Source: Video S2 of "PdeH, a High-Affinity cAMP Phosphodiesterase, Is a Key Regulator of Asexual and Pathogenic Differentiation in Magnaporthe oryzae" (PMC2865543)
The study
The authors delete the genes for a high-affinity (PdeH) and a low-affinity (PdeL) cAMP phosphodiesterase, enzymes that break down cAMP. They test what each does in growth, spore formation and plant infection, and tag the proteins to see where they are in the cell.

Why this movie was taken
It is one of three time-lapses of tagged PdeH at successive stages of infection-related development; this one covers germ tubes at the hooking stage, 4–5 h after conidia (spores) were inoculated. Green is GFP fused to PdeH, driven by the MPG1 promoter in a strain lacking its own PDEH gene. Live epifluorescence, single panel, no second marker. The printed clock runs from 240 m to 264 m, apparently minutes after inoculation; 84 frames, so about 17 s apart if evenly spaced. The scale bar is unlabelled; the matching figure gives 10 µm. No label in the frames says which part is conidium or germ tube.

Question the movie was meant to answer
Where is GFP-PdeH in the cell at this stage, and does its distribution change over time?

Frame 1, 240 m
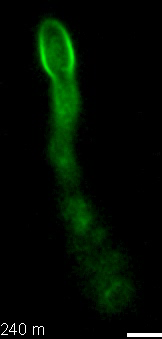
A rice-blast conidium has put out a germ tube and is probably beginning to turn its tip into an appressorium, the cell that will breach the leaf. In this fungus, hard hydrophobic surfaces are known to activate G proteins and the adenylate cyclase Mac1, and the resulting cAMP releases protein kinase A to drive tip swelling. Phosphodiesterases such as PdeH limit that signal, so where PdeH sits helps set where cAMP can build up. GFP-PdeH is the only source of PdeH here, but the MPG1 promoter sets its level, so brightness may not match native abundance.

I take the oval, sharply outlined end as the swollen germ-tube tip, already about 1.6 times as wide as its tube, and the dim, broader, lumpy far end as the conidium, perhaps with its separate cells; nothing labels them. Absolute size is uncertain because the scale bar runs into the frame edge: the tip is 9–10 µm wide if the visible bar is a whole 10 µm, less if it is cut off. At the tip, GFP-PdeH lines the cell edge, consistent with plasma membrane, and is strongest along both flanks, about 40% weaker at the apex and fading at the neck. A weaker pool fills the tip interior and germ tube, with brighter patches that could be cytosol, vesicles or other membranes. The conidium shows a faint curved line, but it is out of focus, so its dimness need not mean less PdeH. The coming frames test whether this cortical pool is stable or moves.

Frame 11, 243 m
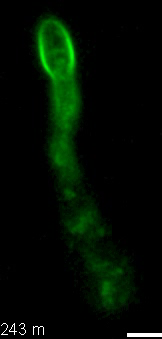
The swollen tip holds its GFP-PdeH at the cell edge while the internal pool keeps rearranging. Over these three minutes both flanks stay strongest and the tip neither lengthens nor widens measurably. The cortical pool is therefore stable on this timescale, through anchoring or balanced exchange, which a steady image cannot separate.

Inside the tip, patches and strands change from one image to the next. By 243 m, faint strands cross the lower half and the apical half looks darker. These dark areas are probably vacuoles or lipid bodies that exclude the protein, shifted by cytoplasmic movement; this is not yet a lasting loss of PdeH.

In the presumed conidium, signal near the germ-tube base briefly curves around a dark centre, then becomes an irregular patch, as if cytoplasm or membrane surrounds a moving organelle. The curved line at the far end persists for about two minutes, then gives way to a short patch, making a fixed septum less likely, though focus could contribute. No net transfer toward the tip is evident.

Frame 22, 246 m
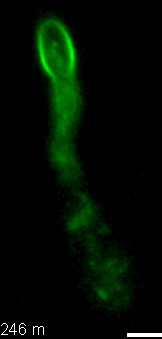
The swollen tip keeps its cortical PdeH in place while organelles and cytoplasm go on shifting inside. Both flanks remain brightest and the tip outline is unchanged, so about six minutes now pass without visible growth or loss from the edge. The cross-strands in the lower half give way to changing strands and, by 246 m, a few small central spots. Signal also briefly re-enters the darker apical half, supporting moving, PdeH-poor organelles rather than lasting depletion.

In the presumed conidium compartment nearest the germ tube, scattered patches form an arc around a dark centre by about 245 m, then condense into an oblique patch within a minute. This repeats the earlier arc-to-patch change, as expected if thin cytoplasm is squeezed around a mobile vacuole or lipid body; membrane-bound PdeH on that organelle, or focus drift, could look similar. The germ tube keeps its diffuse pool, with no directed stream of PdeH toward the tip.

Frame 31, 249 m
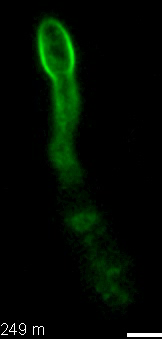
The swollen tip still keeps its PdeH at the cell edge, now about nine minutes without measurable growth, while a PdeH-poor region opens inside it. The small central spots do not last: scattered grains and short strands replace them, and by 249 m a dark area lies across the middle and apical side of the tip, where the interior is now about 40% dimmer than at the start. The base of the tip keeps its signal. A vacuole or lipid body growing or moving into the apical half would explain this, since it would exclude a cytoplasmic protein without touching the edge pool. At 249 m a faint line closes the base of the oval at the neck. It could be membrane at the constriction or an early septum, but it must persist to count.

Below the neck, the germ tube's even signal resolves from about 247 m into slightly brighter flanks around a dimmer core. This suggests PdeH also lines the tube membrane, though a vacuole pressing cytoplasm outward or a slight focus change would look similar.

In the presumed conidium, the oblique patch splits, becomes a transverse band, then a small loop with a dim centre, fitting cytoplasm reshaped around mobile organelles. No net transfer toward the tip appears.

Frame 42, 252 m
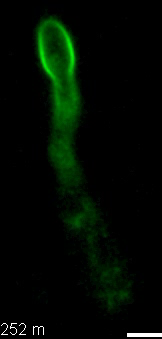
The swollen tip remains open to its germ tube: the faint line across the neck at 249 m is gone within the same minute and does not return, so it was probably passing cytoplasm or organelle membrane rather than an early septum. PdeH in the cytoplasm, and cAMP itself, could presumably still pass between tip and tube.

The tip's cortical PdeH is essentially unchanged after twelve minutes, with no measurable swelling. Inside, the apical half stays dark: it reaches less than half its starting brightness within a minute of 249 m and recovers only slightly by 252 m, while the base keeps most of its signal and briefly thickens beside one flank near 250 m. PdeH-bearing cytoplasm therefore sits mainly toward the neck, as expected if a vacuole or lipid body now occupies the apical part; unequal bleaching of the internal pool is less likely to make so local a change.

Just below the neck, the germ tube shifts between even signal and faintly brighter flanks around a dim core. A mobile vacuole or small focus drift could do this as well as sparse PdeH on the tube membrane. In the presumed conidium, the loop collapses into a patch and then a forked shape, again without net movement toward the tip.

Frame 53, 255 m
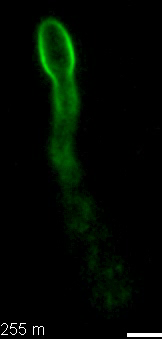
The swollen tip keeps its PdeH at the cell edge, now fifteen minutes without measurable swelling, while the dark, PdeH-poor region spreads from the apical half into the middle. The middle is now about 45% dimmer than at the start, whereas the rim has lost under a tenth, so a uniform loss of fluorescence cannot explain it; an enlarging vacuole or lipid body displacing cytoplasm probably contributes. Weak signal still lies across the tip base at 252–253 m and briefly bridges the neck, but it breaks up within a frame or two, so there is still no septum.

Below the neck, the germ tube shows bright flanks around a dim core from about 253 m, strongest near 255 m at roughly one and a half times the core. One flank runs on from the tip's bright edge, which strengthens the case for sparse PdeH along the tube membrane, although a long vacuole would give the same pattern.

In the presumed conidium, the forked shape becomes a patch, then an arc around a dark centre near 254 m, and ends dimmer and scattered, with less than half the signal it had at 240 m. The tip edge shows no matching gain, so focus drift or bleaching is likelier than export of PdeH.

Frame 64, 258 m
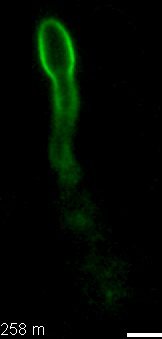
The swollen tip still holds PdeH at its edge, now eighteen minutes without measurable swelling, but its internal pool has thinned steadily. Apart from a slight return of signal near 256–257 m, the interior keeps darkening: by 258 m its apical part has lost about two thirds of its brightness since 240 m, its middle more than half and its base about a quarter, while the rim has lost only about a tenth. The cortical pool and the internal pool therefore behave differently. Probable causes are vacuoles or lipid bodies filling the tip and bleaching of an internal pool that is not replenished; movement of PdeH to the membrane is possible, but the rim does not brighten.

In the presumed conidium compartment nearest the germ tube, scattered signal gathers into an arc by late 256 m, then into a patch at the side away from the tube, which persists from 257 to 258 m. A dim gap separates it from the tube base, probably a vacuole pushing cytoplasm aside. Nothing suggests delivery of PdeH toward the tip.

The germ tube's bright flanks blur into even signal near 257 m, then return by 258 m, when a dim streak also appears nearer the conidium. Membrane PdeH seen in and out of focus, or mobile vacuoles, would both fit. The conidium is much fainter, with bleaching or focus still likeliest.

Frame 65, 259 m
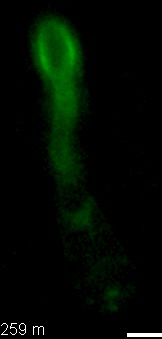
The swollen tip has probably not released its PdeH. Its sharp rim becomes, within one image, a dimmer band more than twice as thick in much the same place, with haze spreading beyond the cell edge and a brighter interior and neck. Protein leaving the membrane could fill the cytoplasm but could not glow outside the cell, so the focal plane has most likely moved away from the tip's middle.

The germ tube's bright flanks merge into even signal in the same step. This links at least this switch to focus and keeps PdeH along the tube membrane plausible, without excluding vacuoles.

The presumed conidium gains detail instead: PdeH signal curves around a round dark body beside the tube base, probably a vacuole or lipid body, and small spots brighten at the far end. The compartment nearest the tube regains some signal but stays at about half its starting level, and the far end gains little overall. Focus therefore explains only part of the earlier conidial fading; bleaching or real loss remains open for the rest. No redistribution of PdeH can be claimed until the tip's rim is sharp again.

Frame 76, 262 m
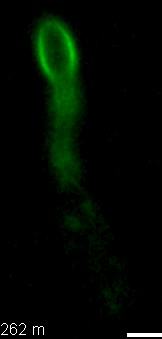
The swollen tip kept its PdeH at the cell edge through the apparent loss. After two soft images, still at 259 m, the rim sharpens on both flanks and most of the haze outside the cell clears. Release and rebinding would hardly restore the same pattern so fast, so the softening was a focus shift. Recovery is incomplete, however: to 262 m the rim stays thicker than at 258 m, one flank is about a quarter dimmer, and the apical and basal interior is brighter. The cell therefore remains slightly off its former focal plane, and these differences should not be read as PdeH moving inward. The tip shows no measurable swelling.

The germ tube does not recover its bright flanks, and PdeH signal stays even along it throughout. The tip's lasting softness makes this same focus offset the simplest explanation, which leaves PdeH on the tube membrane plausible; a vacuole moving away could also let cytoplasm refill the core.

In the presumed conidium, the dark body beside the tube base persists to about 261 m, then the bordering signal separates into two small patches, probably as the organelle shifts. The far-end spots fade, through focus or bleaching, with no matching gain at the tip.

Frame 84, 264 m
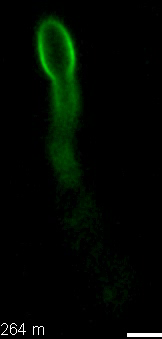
The swollen tip ends the movie with PdeH still at its edge, after 24 minutes without measurable swelling. The rim becomes thinner and crisper again and the interior returns to its earlier darkness, as expected if the cell drifts back toward its former focal plane. With the rim sharp, PdeH at the apex is still about 40% weaker than on the flanks, the same pattern as at the start, so the flank-heavy distribution has not changed.

Just below the neck, a bright flank begins to reappear on one side of the germ tube from about 263 m, and both flanks are clear only in the last image, running on from the tip's edge as the rim sharpens. That pairing supports sparse PdeH along the upper tube membrane, visible when the tube is in focus, though a vacuole filling the core remains possible. No line of signal closes the neck.

In the presumed conidium, the two patches merge into a faint arc by 263 m, then scatter, with no delivery toward the tip.

Overall, this cell keeps a stable cortical PdeH pool and a weaker internal one that shifts and dims. Such placement could limit cAMP near the membrane, but the movie measures neither cAMP nor protein exchange.

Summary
A rice-blast germ tube prepares its tip to become an appressorium, using cAMP as the signal and phosphodiesterases such as PdeH to limit it. I take the oval end as that tip and the dim, lumpy end as the conidium, though nothing labels them. From 240 to 264 m the tip keeps GFP-PdeH at its edge, with the apex about 40% weaker than the flanks, without measurable growth or swelling. A weaker internal pool shifts within a frame or two and also declines: a dark region opens in the apical half by about 249 m and spreads into the middle by 255 m. By 258 m the apical and middle interior has lost more than half its brightness, while the flanks have lost about a tenth. Vacuoles or lipid bodies probably exclude cytoplasm there. At 259 m the rim softens for two images, with haze outside the cell; this was a focus shift, and the rim recovers only partly until the last images. The upper germ tube alternates between even signal and bright flanks, which vanish with the focus shift and return as the rim sharpens. The conidium's signal repeatedly rearranges around dark bodies and ends faint. No lasting septum closes the neck, and no stream of PdeH reaches the tip.

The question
Partly answered. GFP-PdeH sits mainly at the edge of the swollen tip, consistent with plasma membrane, probably also sparsely along the upper germ-tube membrane, with a weaker pool inside the tip, germ tube and conidium. The frames at 240, 246, 255 and 264 m show the edge pool clearly, and its flank-to-apex pattern does not change over 24 minutes. The internal pool does change: patches rearrange, and the tip interior and conidium dim far more than the edge. Focus and bleaching prevent calling that a net loss, and the images from 259 m until about 263 m should not count as a redistribution. The companion movies place this cell between two stages: PdeH lies in internal patches, with no comparable germ-tube rim, at 2–3 h, and in a strong rim around the appressorium, with internal spots, at 6–7 h. They show different cells, so the transition itself is not seen. With one cell, no membrane or organelle marker and MPG1-driven expression, the movie cannot identify the internal compartments, establish native abundance or measure protein exchange.

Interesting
First, the bright edge pool weakens abruptly at the neck although no septum is visible. The companion appressorium at 6–7 h shows the same gap where the germ tube joins. The tip membrane may retain PdeH through a lipid domain, local anchoring or a diffusion barrier. Moderate confidence in the pattern, since depth differs along the cell; low in the cause. Confocal stacks with a membrane marker, photobleaching across the neck, and septin mutants would test it.

Second, the tip interior darkens from the apical half downward while its edge stays bright. Vacuoles or lipid bodies may be enlarging, or internal PdeH may be bleaching or moving to the membrane, although the rim does not brighten. The moving patches could include endosomes: at this hooking stage the cAMP-pathway regulator Rgs1 rides mobile tubules and vesicles [PMC3731250]. Moderate confidence in the darkening, low in the cause. Vacuole, lipid and endosome markers, free cytosolic fluorescent protein and photobleaching recovery would separate these.

Third, conidial signal falls by about two thirds by 258 m while the tip edge barely fades. In this fungus, mitosis occurs in the germ tube at 4–6 h and autophagic breakdown of the conidium follows [PMC3308974], so early turnover is possible, but low confidence: conidial signal also falls strongly at 2–3 h in the companion movie, and focus, bleaching and a dark display cutoff that exaggerates loss of dim signal could suffice. Sparse imaging in three dimensions, with a stable reference marker and in an autophagy mutant, would test it.

